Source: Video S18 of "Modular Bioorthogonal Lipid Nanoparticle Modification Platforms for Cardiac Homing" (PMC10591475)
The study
The authors build a two-part protein coat for lipid nanoparticles. One part anchors in the lipid membrane and carries GFP; the other carries mCherry, with or without the fibronectin-binding bacterial protein CshA. They test the coated particles on cultured cells and in larval zebrafish.

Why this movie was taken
It is one of the control injections. Protein fusion 3 (mCherry joined to SpyTag, with no CshA, no membrane anchor and no nanoparticle; 2 nL at 30 µM) was microinjected into the duct of Cuvier of a larva 2 days after fertilization. Heart, dorsal aorta and caudal vein plexus were filmed; this movie is the dorsal aorta. Red is mCherry; GFP would be green, but this protein has none. Live confocal imaging, single panel, clock from 0.00 to 30.30 s, about 380 distinct images (roughly 0.08 s apart). Scale bar 10 µm.

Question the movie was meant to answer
How is the mCherry signal of the control protein distributed in the dorsal aorta, and does it change or stay in place during filming?

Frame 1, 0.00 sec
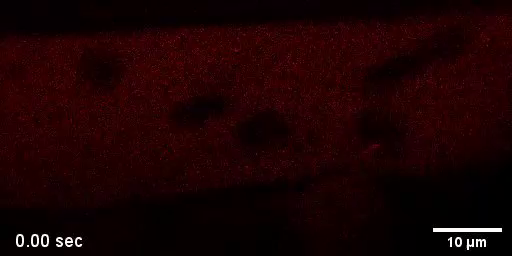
The dorsal aorta carries blood from the heart down the trunk, and at two days after fertilization it is a simple tube: a thin endothelial lining around plasma and mostly nucleated red cells, driven in pulses by the heartbeat. Protein injected into the duct of Cuvier enters the venous return to the heart and is pumped into this vessel. Fusion 3 has neither the fibronectin-binding CshA nor a membrane anchor, so the film tests whether mCherry-SpyTag alone stays dissolved in plasma or sticks to the wall or blood cells.

At the start the protein behaves like a plasma tracer. mCherry fills the roughly 20-25 µm lumen diffusely, with no brighter rim along either endothelial border, so no wall enrichment is detectable, although the signal is weak and grainy. Several dark silhouettes, mostly 6-8 µm long, are probably red cells, which exclude the protein and show neither internal signal nor a bright coat; the longer one may be a cell seen edge-on, or stretched by movement during the scan. One small brighter spot beside a cell near the lower wall could be aggregate, uptake or autofluorescence. Faint signal beneath the vessel may come from a neighbouring vessel or leaked protein. Whether any of this stays put needs later frames.

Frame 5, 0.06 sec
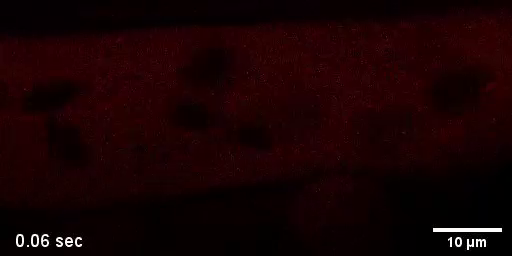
Blood is moving through the aorta too fast for this sampling to follow: in 0.06 s the arrangement of probable red cells has largely changed, with two now close together where the lumen was nearly empty and the long silhouette gone. In other work, peak cell velocity in the aorta of control zebrafish embryos was about 0.76 mm/s (PMC1955438), enough to cross more than half of this 75 µm stretch between images, so direction and speed cannot be read here. Two mid-lumen cells lie near earlier positions, but their sizes differ and they are probably new arrivals.

mCherry-SpyTag still fills the plasma between cells, with no bright rim on either endothelial border. The bright spot near the lower wall has gone, which argues against a deposit fixed to the endothelium, and a different small spot now lies against another cell. Such spots may travel with blood cells, though two images cannot show attachment. Faint signal beneath the vessel stays put, consistent with a neighbouring vessel or leaked protein. The plasma is about 12% dimmer, too abrupt a change for clearance; it may follow the beat.

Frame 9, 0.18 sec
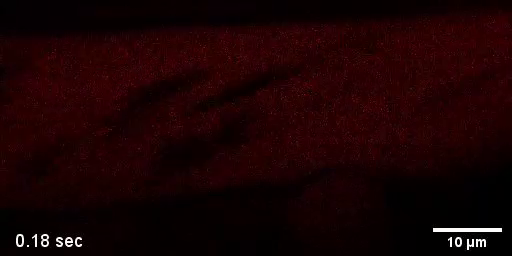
Blood in the aorta is probably accelerating into a heartbeat's ejection phase. At 0.06 s the probable red cells were compact; by 0.18 s two mid-lumen cells are drawn into thin oblique streaks about 15 µm long, and others slant the same way. Zebrafish red cells are unlikely to stretch that far in a vessel this wide. More likely, each cell moves while the scan crosses it line by line, so the shared slant reports faster flow; cells turned edge-on could explain the narrowness, but not the length. This favours motion as the cause of the long silhouette at the start, and refines my earlier remark: speed is readable in relative terms, direction still not without knowing the scan order.

The plasma mCherry-SpyTag remains diffuse up to both endothelial borders, without a rim, even as the cells race past. The dimming at 0.06 s has nearly reversed with the faster flow, so it was no loss of protein. Signal beneath the vessel persists in place, separated from the lumen by a dark line, probably the aortic wall.

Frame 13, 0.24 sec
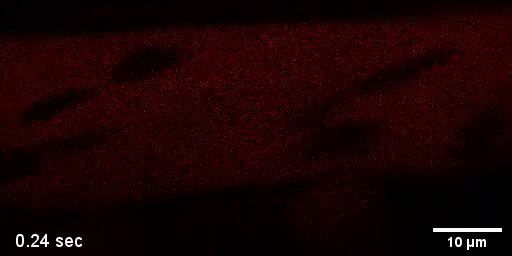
Blood in the aorta is still moving fast, and no red cell can be traced from 0.18 s. The two mid-lumen streaks are gone and that part of the lumen is now clear plasma, while a new group of cells lies upstream or downstream of it. Most of the sharper silhouettes keep a similar slant, so the fast phase has probably continued, with no clear slowing. Their lengths differ, from about 9 µm to a thin streak exceeding 20 µm. My earlier note leaned too heavily on length as a sign of speed: a cell spanning more scan lines is drawn out further at the same speed, and cell orientation or two cells in tandem could add to it.

mCherry-SpyTag fills the space those cells left at about the surrounding plasma level, as expected of freely dissolved protein. No stained outline of the departed cells remains, and neither endothelial border gains a rim. The faint signal beneath the aorta remains in place.

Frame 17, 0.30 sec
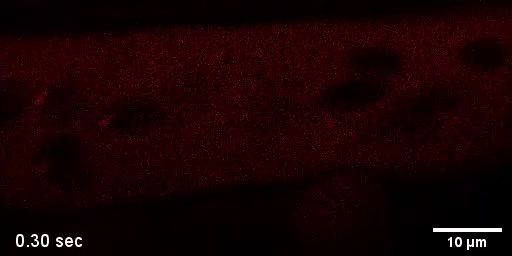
Blood in the aorta has probably slowed as the ejection pulse fades. The thin slanted streaks of 0.24 s have given way to compact ovals, mostly 6-9 µm long, close to the shapes at 0.06 s. The same cells cannot be followed across the gap, so this rests on reduced motion distortion. Return to compact shapes within 0.06 s also argues against lasting cell deformation. Two slow phases about 0.24 s apart suggest a cycle of roughly a quarter to a third of a second. In unanaesthetised zebrafish embryos at 28 °C the heart averaged 197 beats per minute (PMC7005164), a 0.30 s cycle, so a heartbeat fits; one cycle cannot settle the rate.

mCherry-SpyTag still fills the plasma without a rim on either endothelial border. Small brighter spots now sit against or near several probable red cells, resembling the one at 0.00 s. That makes pure noise a less likely explanation for the earlier spot. They may be protein aggregates or patches on cells carried in the blood, or autofluorescence; faster flow could smear them out of view. None forms a complete coat, and one frame cannot show attachment.

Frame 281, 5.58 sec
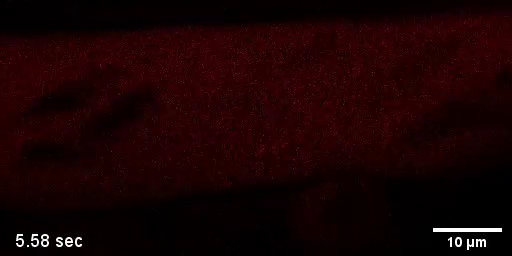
After about five seconds and some eighteen heartbeats, the aorta is in much the same state: pulsing blood carries new red cells through plasma that still holds dissolved mCherry-SpyTag. Slanted, drawn-out cells alternate with compact ones all through this interval, steadily enough to give about 200 cycles per minute, one every 0.30 s, which is most likely the heartbeat. The plasma itself brightens by roughly 15% in each fast phase, perhaps because fast flow brings in protein less bleached by the scan. The protein reaches both endothelial borders without a rim and shows no clear loss.

The clearest event is a round body, about 2 µm across and four to five times brighter than plasma, carried through the lower half of the lumen. At 0.96 and 1.02 s, in a slow phase, it moves some 25 µm along the vessel, about 0.4 mm/s. Aortic blood runs from heart to tail, so this gives the tailward direction. It is probably an aggregate or a loaded cell fragment.

Beneath the aorta, single dark cell-sized bodies appear within the rounded signal and vanish, for example at 0.48, 1.02 and 5.58 s. This makes a perfused neighbouring vessel, cut across, much more likely than leaked protein.

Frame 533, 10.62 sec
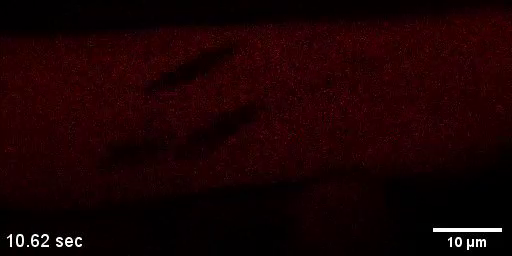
The aorta is still in the same pulsatile state after another five seconds, so mCherry-SpyTag continues to circulate in plasma without visible accumulation. It reaches both endothelial borders without a rim and refills space left by passing red cells. Averaged over beats, the plasma is within a few percent of its starting brightness.

Red cells drawn out and slanted at 10.32 and 10.38 s become compact, some nearly round, at 10.44 and 10.50 s, then lengthen again by 10.62 s. This again fits alternating fast and slow flow over 0.30 s, about 200 beats per minute. Single cells cannot be followed, but the shared rhythm stays regular.

A small bright spot lies against one cell at 10.32 s and is absent at 10.38 s. Because it appears during a fast phase, my suggestion that fast flow smears such spots from view is weaker. It was probably a passing aggregate or autofluorescent body; attachment to the cell is unproven.

The rounded signal beneath the aorta stays in place, while dark cell-sized bodies keep crossing its interior, as at 8.64 and 10.44 s. Blood cells are therefore probably flowing through a neighbouring vessel about 13 µm wide.

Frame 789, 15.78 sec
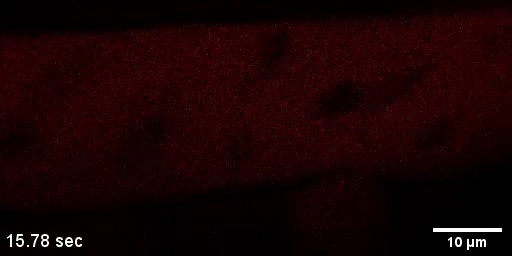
The aorta remains in the same pulsatile state after another five seconds, with mCherry-SpyTag still circulating as dissolved protein. Plasma signal reaches both endothelial borders without a rim or wall build-up. Averaged over beats it is about 5% below the start, a small change that focus, bleaching or slow clearance could each produce.

Red cells drawn out at 15.42 s become compact by 15.60 s and are long, thin streaks again at 15.72 s, a further example of fast and slow flow alternating over about 0.3 s. At 15.78 s one compact cell lies beside a fainter slanted streak, so cell orientation, depth or position across the flow probably also shapes the silhouettes, and one frame cannot fix the phase of the beat. The fainter cells probably lie partly outside the focal plane.

Small bright spots lie against cells at 12.96, 14.82 and 15.66 s, each gone by the next image, again favouring passing, possibly cell-borne bodies over a wall deposit. The rounded signal beneath the aorta persists in place, and dark cell-sized bodies again cross it, as at 10.98, 11.88 and 15.30 s, supporting a neighbouring perfused vessel.

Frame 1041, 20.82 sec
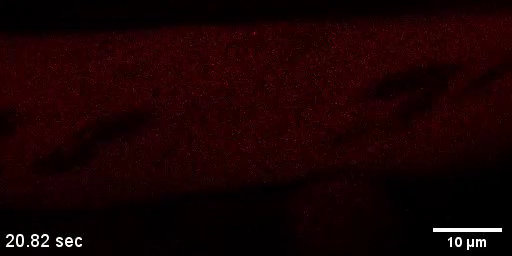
The aorta still carries pulsing blood through mCherry-labelled plasma, and this beat suggests an arterial flow profile: gradual slowing, then abrupt re-acceleration. Red cells drawn into slanted streaks at 20.46 s shorten at 20.52 s, are compact by 20.58 s and mostly rounded at 20.64-20.70 s. They are slanted again at 20.76 s and remain so at 20.82 s. Ventricular ejection would produce the quick rise, and vessel recoil and resistance the slower decline. The cycle again lasts about 0.3 s.

mCherry-SpyTag shows no rim on either endothelial border, so it is behaving as dissolved protein rather than binding the wall. Its beat-averaged brightness is some 6% below the start, and signal outside the aorta has also weakened, so this is not specific evidence of clearance.

A bright spot sits against a dark cell at 17.94 s, and two lie on or against cell silhouettes at 20.64 s, all gone by the next image. Repeated association with cells makes cell-borne aggregate, uptake or autofluorescence more plausible than free particles, without proving attachment. Dark cell-sized bodies still pass through the vessel beneath the aorta, as at 16.44 and 17.40 s.

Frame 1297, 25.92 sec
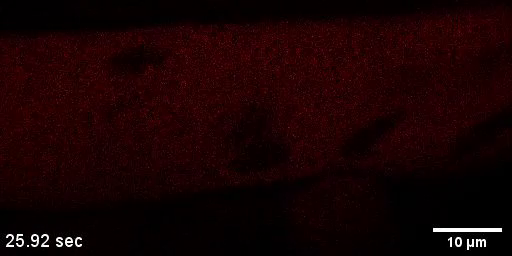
The aorta is still in the same pulsatile state five seconds on, and mCherry-SpyTag continues to behave as dissolved plasma protein. It fills the stretch of lumen now empty of cells up to both endothelial borders, with no rim and no stained residue. The slight decline in beat-averaged brightness continues, and remains smaller than the swing within each beat.

Red cells are slanted at 25.62 s, compact or nearly so from 25.68 to 25.80 s, and thin streaks again by 25.86 s. The abrupt re-acceleration I linked to ventricular ejection therefore recurs. The slowing looks abrupt in this beat too, but different cells are compared at each step, so one beat is a poor guide to the profile. At 25.92 s a broad silhouette, perhaps two overlapping cells, lies near the lower wall beside a slanted one. Distance from the wall alone therefore cannot explain their shapes; orientation and depth probably contribute.

A brighter body at 23.16 s is stretched into a slanted streak in the fast phase, as expected if movement during the scan draws out particles as well as cells. A faint spot touches a cell at 25.68 s. A dark body crosses the vessel beneath the aorta at 25.74 s.

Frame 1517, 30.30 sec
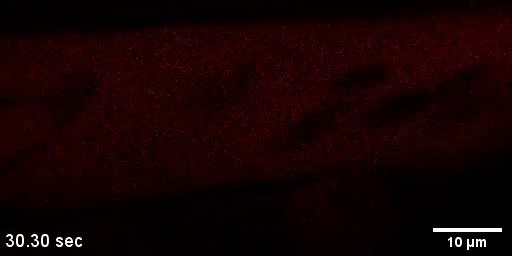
The aorta ends the film as it began, with pulsing blood carrying red cells through plasma that contains dissolved mCherry-SpyTag. Red cells are thin slanted streaks at 30.12 s, compact by 30.18 s, and slanted again at 30.30 s. Over the whole film the rhythm holds at 201 cycles per minute. Slowing takes one sampling step here, but averaged over about 100 beats the slant rises within roughly 0.06 s and fades over about 0.12 s, so the quick-rise, slower-decline profile proposed at 20.82 s does hold on average. At 30.24 s, in the slow phase, the cells point in different directions, one tilted against the usual slant. This supports motion during scanning as the main cause of the shared slant in fast phases.

The protein still reaches both endothelial borders without a rim. The final frame is dim mainly because plasma brightness swings with each beat; beneath that swing the signal fell about 6-8% over the film, and outside the aorta as well, so clearance cannot be separated from bleaching or focus. Over 30 s the control protein shows no detectable wall retention, as expected without CshA or an anchor; sparse binding or slower uptake could escape this weak signal. Dark cell-sized bodies still cross the signal beneath the aorta, as at 28.56 and 29.58 s, so it is probably a perfused vessel.

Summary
The dorsal aorta carries pulses of blood from the heart, and injected mCherry-SpyTag travels in it as dissolved plasma protein. At 0.00 s the protein fills the lumen, about 24 µm wide, while probable red cells exclude it and appear as dark silhouettes. Between 0.06 and 0.30 s these change from compact to long and slanted and back again. This most likely reports flow speed during the scan rather than real stretching; a bright body drawn into a slanted streak at 23.16 s behaves the same way.

The alternation repeats through the whole film at 201 cycles per minute, one every 0.30 s, most likely the heartbeat. On average the slant rises within about 0.06 s and fades over about 0.12 s, as expected of ventricular ejection and slower run-off. Even in the slow phase blood keeps moving: the cell pattern shifts about 27 µm between images, or 0.45 mm/s, and a bright body near 1 s moves in the same direction at about 0.4 mm/s. In an aorta that direction is tailward. Plasma quickly refills the space behind departing cells and leaves no stained outlines.

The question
The control protein is spread diffusely through aortic plasma. Its signal reaches both endothelial borders without a bright rim, and the red cells carry no complete coat. This distribution is maintained from 0.00 to 30.30 s, although the protein itself is carried along with the blood. The frames at 0.00, 0.24, 5.58, 20.82 and 30.30 s show it.

Plasma brightness swings by about 15% with each beat, which explains most of the apparent flicker. Averaged over beats it falls about 6-8% in 30 s. Signal outside the aorta falls too, so bleaching or focus may account for it and clearance cannot be inferred.

The movie answers clearly for overall distribution over 30 s, and well for strong wall retention. Even a rim a tenth brighter than nearby plasma should have shown in the time average. Sparse binding could still hide, and slower uptake or clearance lies outside the film. Any effect of CshA needs the matched movies.

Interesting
First, bright bodies pass occasionally. The strongest, about 2 µm across and four to five times brighter than plasma, crosses at 0.96-1.02 s. Smaller spots lie beside cells at 0.00, 0.30, 14.82, 17.94 and 20.64 s, and spots touch cells more often than chance predicts. They could be protein aggregates, cells that took up protein, or autofluorescence. I am confident they pass, but unsure what they are. Uninjected larvae, centrifuged protein and blood-cell or macrophage reporters would help distinguish these.

Second, the beat of about 200 per minute is at the upper end for this age, not abnormal. Reports at 28 °C range from about 142 at 48 hours (PMC8589177) to an average of 197 in unanaesthetised embryos (PMC7005164). The brightening of plasma in each fast phase may mean that fast flow replaces protein bleached by the scan; this is a guess, which varying laser power would test.

Third, the rounded signal beneath the aorta is probably a neighbouring vessel about 13 µm wide, cut across. Dark cell-sized bodies fill its centre in about one image in ten, as often as at a point in the aorta, and not in the tissue around it. A dark line, probably wall, separates the two. Which vessel it is remains unknown; z-stacks with an endothelial reporter would tell.

